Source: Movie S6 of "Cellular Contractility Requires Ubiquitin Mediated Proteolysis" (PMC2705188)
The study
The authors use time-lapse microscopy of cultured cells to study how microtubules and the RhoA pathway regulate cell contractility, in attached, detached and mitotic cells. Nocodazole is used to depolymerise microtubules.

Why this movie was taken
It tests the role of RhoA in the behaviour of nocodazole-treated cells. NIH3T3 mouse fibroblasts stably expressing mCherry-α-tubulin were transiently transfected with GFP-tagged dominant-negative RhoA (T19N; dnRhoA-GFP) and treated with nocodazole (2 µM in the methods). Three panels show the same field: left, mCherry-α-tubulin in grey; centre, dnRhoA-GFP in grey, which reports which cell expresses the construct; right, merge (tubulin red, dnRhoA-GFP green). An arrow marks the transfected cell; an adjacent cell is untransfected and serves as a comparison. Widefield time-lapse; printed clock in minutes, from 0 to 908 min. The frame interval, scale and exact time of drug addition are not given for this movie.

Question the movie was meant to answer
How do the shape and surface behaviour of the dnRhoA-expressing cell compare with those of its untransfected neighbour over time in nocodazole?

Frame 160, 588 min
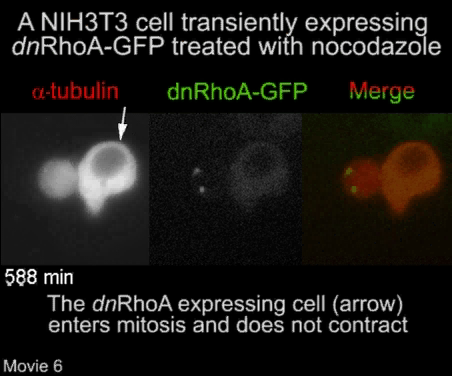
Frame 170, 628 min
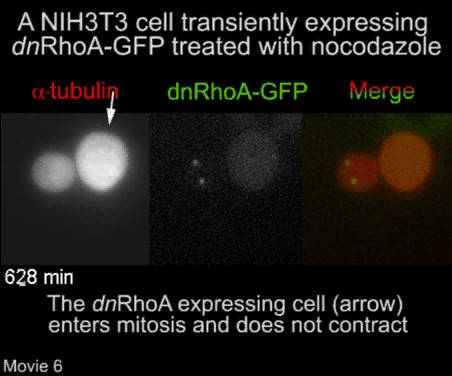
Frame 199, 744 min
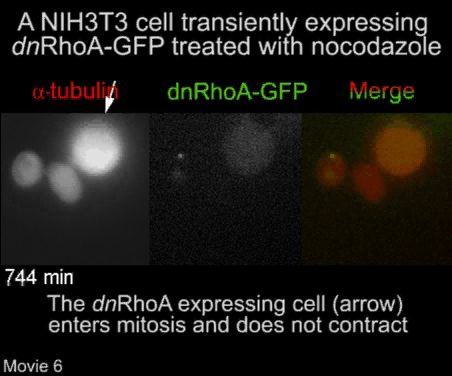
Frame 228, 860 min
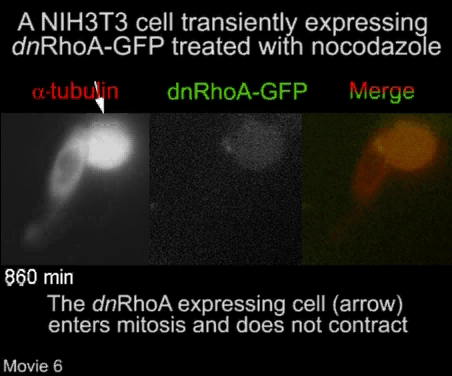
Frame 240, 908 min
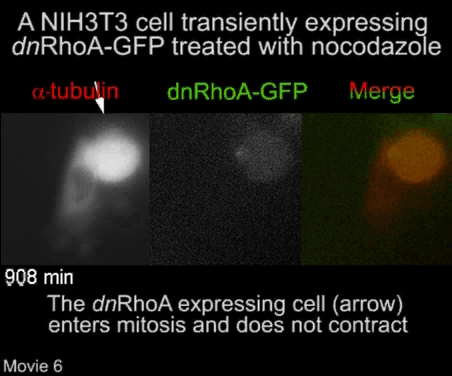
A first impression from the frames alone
The two lobes of one arrested cell behave differently: the smooth inner lobe buckles about half an hour before the mottled outer lobe. Seen: after the constriction the outer lobe stays round and has mottled, tubulin-poor patches, while the inner lobe is evenly filled. The inner lobe bends and forms knobs from about 764 min (clearly bent by 776 min), while the outer lobe is distorted only from about 796 min; the later nucleus appears on the outer side of the rejoined cell. Inference: all or most chromatin lies in the outer lobe, and chromatin-derived signals may keep the nearby cortex calmer. Established: in other cells a chromatin-centred Ran-GTP signal locally displaces cortical contractile or polarity proteins. Alternatively the contact with the dnRhoA cell mechanically loads the inner lobe. A neck-limited difference in Cdk1 is also possible.

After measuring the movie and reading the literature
Half of a pinched arrested cell writhes first
In one mitosis-arrested cell treated with a microtubule-destroying drug, which had pinched into two connected halves, one half began writhing up to about half an hour before the half in which the nucleus later re-formed; with one cell and no DNA marker, the cause is untested.

The tests that would establish the proposed cause could not be run: there is no DNA, Ran or myosin marker, and only one two-lobed event of this kind. What follows concerns one cell.

The untransfected neighbour enters mitosis at 568 min, stays nearly spherical for about 100 min, then pinches into two lobes joined by a neck. From 700 to about 756 min both lobes keep smooth outlines, although the inner one, beside the round dnRhoA cell, is larger and elongated by 724 min. The inner lobe then bends and throws out knobs while the outer one stays round. Convexity falls below 0.90 at 760 min in the inner lobe and at 792 min in the outer. Knobs on the neck leave a lag of about 15-32 min, but the order is plain in raw frames. The observation is confirmed.

The outer lobe has patchier tubulin signal than the inner (3.6% against 1.4% residual contrast), and its pattern persists between frames. Green particles on that lobe do not explain it. Yet the evidence is softer than it looks: over whole lobes the difference is smaller, it disappears at frame 203, it is not obvious in Figure 5, and the single round mitotic cell, which contained all its chromosomes, was initially as smooth as the inner lobe. The better clue is the nucleus, which returns on the outer side from 816 min, with the green particles as landmarks. That most chromosomes were in the outer lobe is a reasonable inference, not a demonstration.

Whether chromosomes delayed the contraction is untested. Chromosome content is confounded with neighbour contact, lobe size and shape; chance alone gives this order half the time; and the authors describe contraction sites as random. Of five other movies, S8B shows a round lobe with a dark centre beside writhing lobes in nocodazole, and S5A a calm spindle-bearing lobe, but with microtubules. S4B shows no calm lobe, and S5B, S7A and S3 are unclear. The outer lobe also contracts strongly in the end.

Figure 5 pictures the asymmetry without comment. The text makes the spatial point only for the spindle. In the nearest independent paper opened, severed anaphase halves contract according to midzone microtubules although both contain chromosomes, which does not favour a simple chromosome rule.

Conclusion: a real order of events in one cell, a probable chromosome location, and no test of cause. Scoring isolated nocodazole-treated cells with a DNA marker would show whether there is anything beyond chance.

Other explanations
1. Random site of contraction: one of two lobes must go first, a 50:50 chance. The paper says 'multiple random locations'. For: n=1 and S4B. Against: nothing here. About 40%.
2. Contact with the dnRhoA cell or lobe geometry: the inner lobe touches the large round neighbour, is larger and is elongated by 724 min. Fully confounded with chromosome content. Against: much of the early deformation is at the inner lobe's free lower end. About 25%.
3. Passive bulk of chromosomes stiffening or filling the outer lobe: not separable from signalling; part of the chromosome-linked 30%, about 20%.
4. Different Cdk1 timing across the neck: nuclear return follows in about 20-50 min, but there is no reporter. Under 5%.
5. Residual microtubules near chromosomes in the outer lobe: the paper shows spindle proximity prevents contraction; no fibres visible, not excluded. Under 5%.
6. Focus, halo or bleed-through: does not explain the order of deformation visible in raw frames; green-speck bleed-through rejected. Focus and halo could contribute to the texture difference and were not cleanly separated.

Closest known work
Nearest opened: PMC2705188 (source): same contractions, RhoA dependence, and a calm part near the spindle. Differs: this lobe pair shows no spindle, and chromosome position is not considered.
PMC544570 (opened, passages): in severed anaphase NRK cells, only the half with midzone microtubules contracts (all of 8 cells), though both halves form nuclei. Same two-compartment logic, different cause; its result goes against chromosome presence alone deciding contraction there.
Abstract only: PMC7401816 (polar cortex relaxed by astral microtubules and dynein), PMC12188313 (centrosomal Aurora A inhibits cortical ECT-2), PMC2938347 (RhoA-dependent protrusion in microtubule-inhibited goat oocytes).
Work on chromatin-derived Ran signals and kinetochore PP1 relaxing nearby cortex is recalled, not retrieved and not tested.
Left as new: only the order of deformation of two lobes relative to where the nucleus returns, in one cell.

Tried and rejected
Halo-subtracted segmentation without masking joined the lobes to the bright cell; replaced by masked, watershed-split lobes. Edge width as a focus measure was uninformative (outer 12-21 px, inner 10-19 px), so focus was not excluded as a contributor to texture. GFP-speck bleed-through was tested and rejected. Lobe brightness was not used for tubulin content because of the halo. A general rule that chromosome-bearing lobes stay calm was rejected as unsupported (S4B).

